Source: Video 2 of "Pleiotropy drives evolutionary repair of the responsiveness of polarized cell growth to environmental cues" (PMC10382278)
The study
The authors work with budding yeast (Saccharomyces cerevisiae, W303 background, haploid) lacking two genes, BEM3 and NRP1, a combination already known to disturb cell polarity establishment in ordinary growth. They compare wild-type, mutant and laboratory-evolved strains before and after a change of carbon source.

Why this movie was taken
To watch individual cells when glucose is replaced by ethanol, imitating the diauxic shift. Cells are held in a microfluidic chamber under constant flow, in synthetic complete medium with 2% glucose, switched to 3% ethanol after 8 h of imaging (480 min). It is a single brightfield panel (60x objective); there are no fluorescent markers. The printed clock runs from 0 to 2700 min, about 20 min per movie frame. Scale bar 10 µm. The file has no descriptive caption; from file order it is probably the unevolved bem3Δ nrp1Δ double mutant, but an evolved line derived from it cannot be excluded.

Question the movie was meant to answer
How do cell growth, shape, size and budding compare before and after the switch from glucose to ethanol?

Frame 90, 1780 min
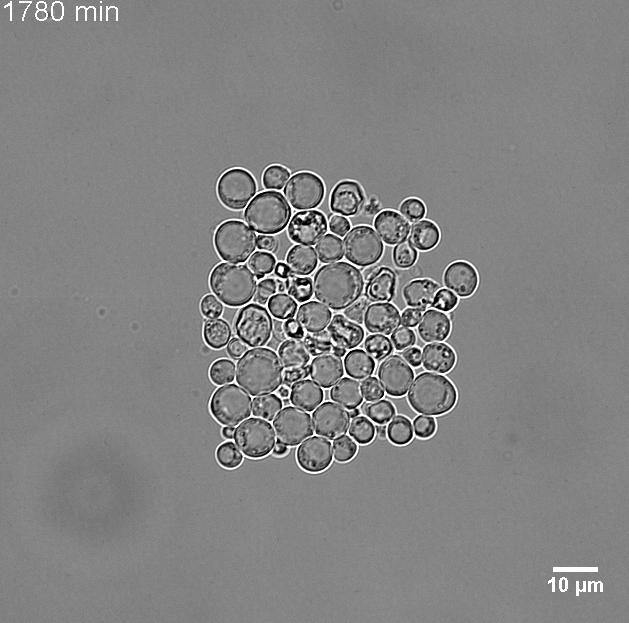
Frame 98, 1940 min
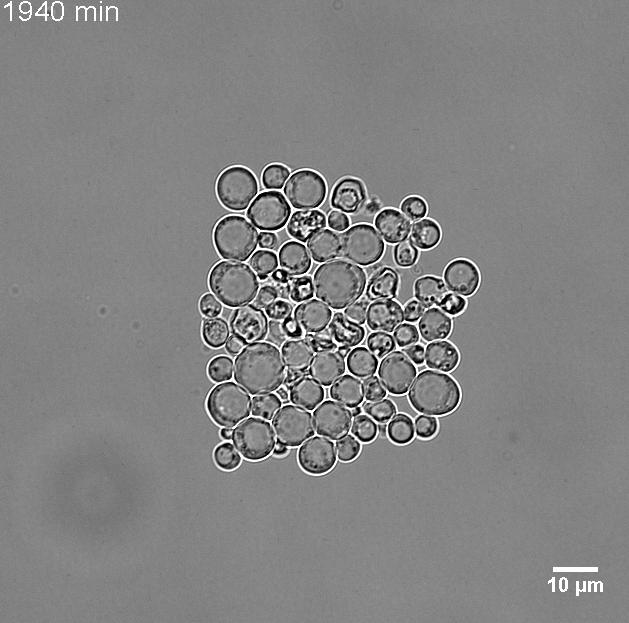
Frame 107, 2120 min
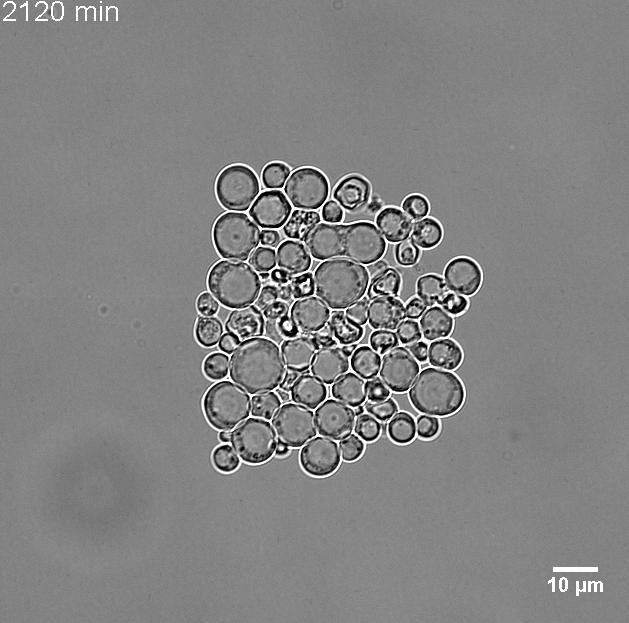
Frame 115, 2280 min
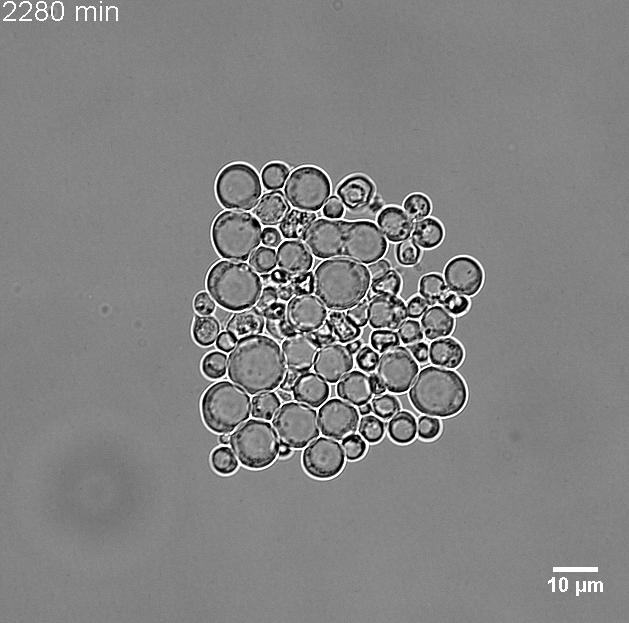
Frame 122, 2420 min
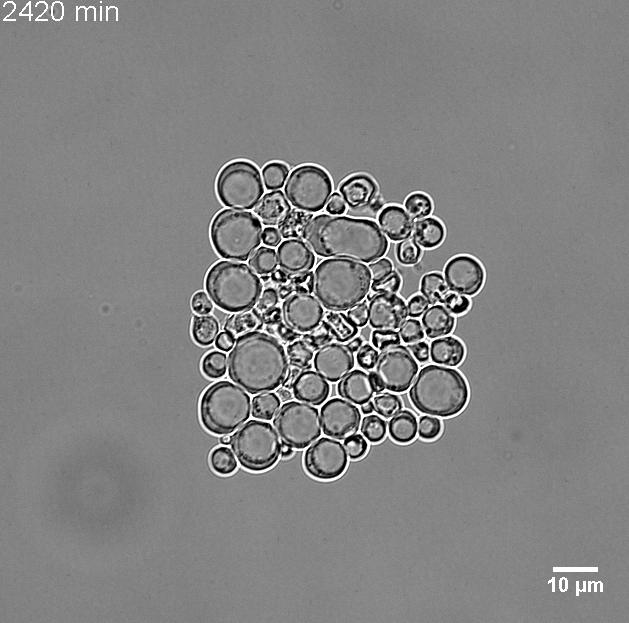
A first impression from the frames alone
Two separately outlined neighbours become one body, then merge their vacuoles about nine hours later. Frames show two rounded outlines until about 1800 min. One waisted outline with a granular band at the junction is present by 1860 min, and two smooth compartments persist until 2380 min. By 2420 min there is a single compartment about 14 µm long and the waist is almost gone. At 2700 min the failed body is waisted again, as if the old neck still shaped the wall. Known: a yeast bud neck is normally about 1 µm wide, held by septins and chitin, and walled vegetative cells of one mating type do not fuse. Inference: either a bud stalled at the carbon switch had its neck stretched open by isotropic swelling, or a thin septum broke. Neck widening by swelling in a cell-cycle-stalled pair would be an unusual route to a two-lobed giant. The long delay suggests that granular cytoplasm, or nuclei at the junction, kept the vacuoles apart.

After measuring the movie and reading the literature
Two neighbouring swollen yeast cells become one body
In yeast swelling on ethanol, two touching cells come to share one outline, widen as a two-lobed body, and pool their vacuoles just before dying; this was seen once in each of the paper's two movies, and its cause is untested.

First, what could not be done. These are single-plane brightfield movies without markers, so neither shared cytoplasm nor absence of a wall can be proved, and lineage tracing proved parentage in neither of the two pairs. The bright-line test at the contact also failed as specific evidence, since a control contact of the same cell dimmed as much.

What is seen still stands. After the switch to ethanol two swollen neighbours in the main movie have separate outlines until about 1820 min. By 1860-1920 min one outer outline encloses both, and aligned views show granular cytoplasm between two round vacuoles, without a straight wall. The notch then widens smoothly from 4.6 um at 1860 min to 7.7 um at 2340 min. The vacuoles open into each other at 2400 min and are one at 2420 min. A thick dark rim follows at 2440 min, and at 2700 min there is one collapsed two-lobed corpse. No image shift or focus jump explains it.

Video_1 contains one clear pair that follows the same order: a shared outline from about 1960-2060 min, compartments joined at 2160 min, dark rim at 2180 min, collapse at 2240 min. A dark arc between its lobes lasts until 2140 min, so its early continuity is weaker evidence. The total is two events, one per movie, with no count of the contacts that did not fuse. Neither movie is captioned, so no genotype claim is made.

In both pairs the vacuoles merge within about 20-40 min of the dark rim. Late merger therefore looks like part of dying, and a special barrier is not required (inference).

The smaller partner in both pairs appeared beside the larger at 380-460 min, just before the switch at 480 min, which fits mother and bud. Against this, other parents are possible, gaps between partners are visible at times, and the Video_1 cell may have budded at 1420 min. The strains are MATa, so mating is unlikely. I lean to a weak or incomplete septum opened by swelling; a neck that never closed and fusion of unrelated cells remain open.

The paper describes swelling and lysis, but not this, in its text, Figs 1A and 3C or the supplements examined. That the chitin ring sets neck width is known, and incomplete cytokinesis under metabolic stress has been reported. What is left as new is the time course in two pairs.

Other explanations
1. Septum weak, incomplete or broken, then stretched (about 35%). For: wall-like band seen then lost, steady widening. Against: no wall marker.
2. Neck never closed, stretched by isotropic swelling (about 25%). For: smooth widening, partner of bud age. Against: two outlines with visible gaps for hours, and no narrow-neck stage.
3. Fusion of unrelated touching cells with thinned walls (about 25%). For: parentage unproven, gaps seen earlier. Against: no other clear fusion among the contacts surveyed by eye, though they were not counted.
4. Depth overlap or optical loss of the boundary until death, with the wall breaking only at the vacuole stage (about 12%). For: one focal plane, weak ridge before the event, R|central ridge fell too, dark arc to f108 in Video_1. Against: no straight wall seen in aligned views for about 8 h in the main movie, and steady widening.
5. Mating (under 3%): strains are MATa, no projections seen.
Delay: in 2 of 2 pairs vacuole merger comes within about 20-40 min of the dark rim that precedes collapse, so onset of death is a simpler account than granules or nuclei holding vacuoles apart. That is inference from timing.

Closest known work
Nearest opened: PMC8471060 (passages), a review stating the Chs3 chitin ring reinforces the septins and defines neck width, citing Schmidt et al. 2003 on neck integrity (not opened). Same: a junction with a weak local wall could widen. Differs: chitin and septin function, not a carbon switch; no joining of apparently separate cells.
PMC6300885 (passages): hypoxia gives large-budded and multi-budded cells with incomplete cytokinesis, attributed to poor chitin supply. Same: metabolic change with failed separation and enlargement. Differs: no time-lapse of joining, widening or vacuole merger.
PMC4951512 (passages): review of polarity and cytokinesis; Cdc42 cycling needed for the septin collar. No such event in the passages read.
PMC10382278 (source): swelling and lysis only.
Ten searches returned no report of this sequence among titles and openings.
Left as new: the time course of joining, widening, then vacuole merger at death onset, in two pairs on ethanol.

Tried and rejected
Ridge at the contact as proof of wall loss: rejected, because S|R was weak beforehand and the control R|central fell in the same proportion. First waist measures: the halo threshold scattered between 3.2 and 5.6 um, and the fixed-position waist mixed lobe growth with notch width and had missing edges; both replaced by the aligned notch width. Automatic widths in Video_1: too noisy. Body length after f122: failed on bright rims. Lineage to birth: gives age and neighbourhood, not parentage. Drift, focus jump, splice: not found. More fused pairs by eye in selected frames: none clear, small ones could be missed, no denominator.

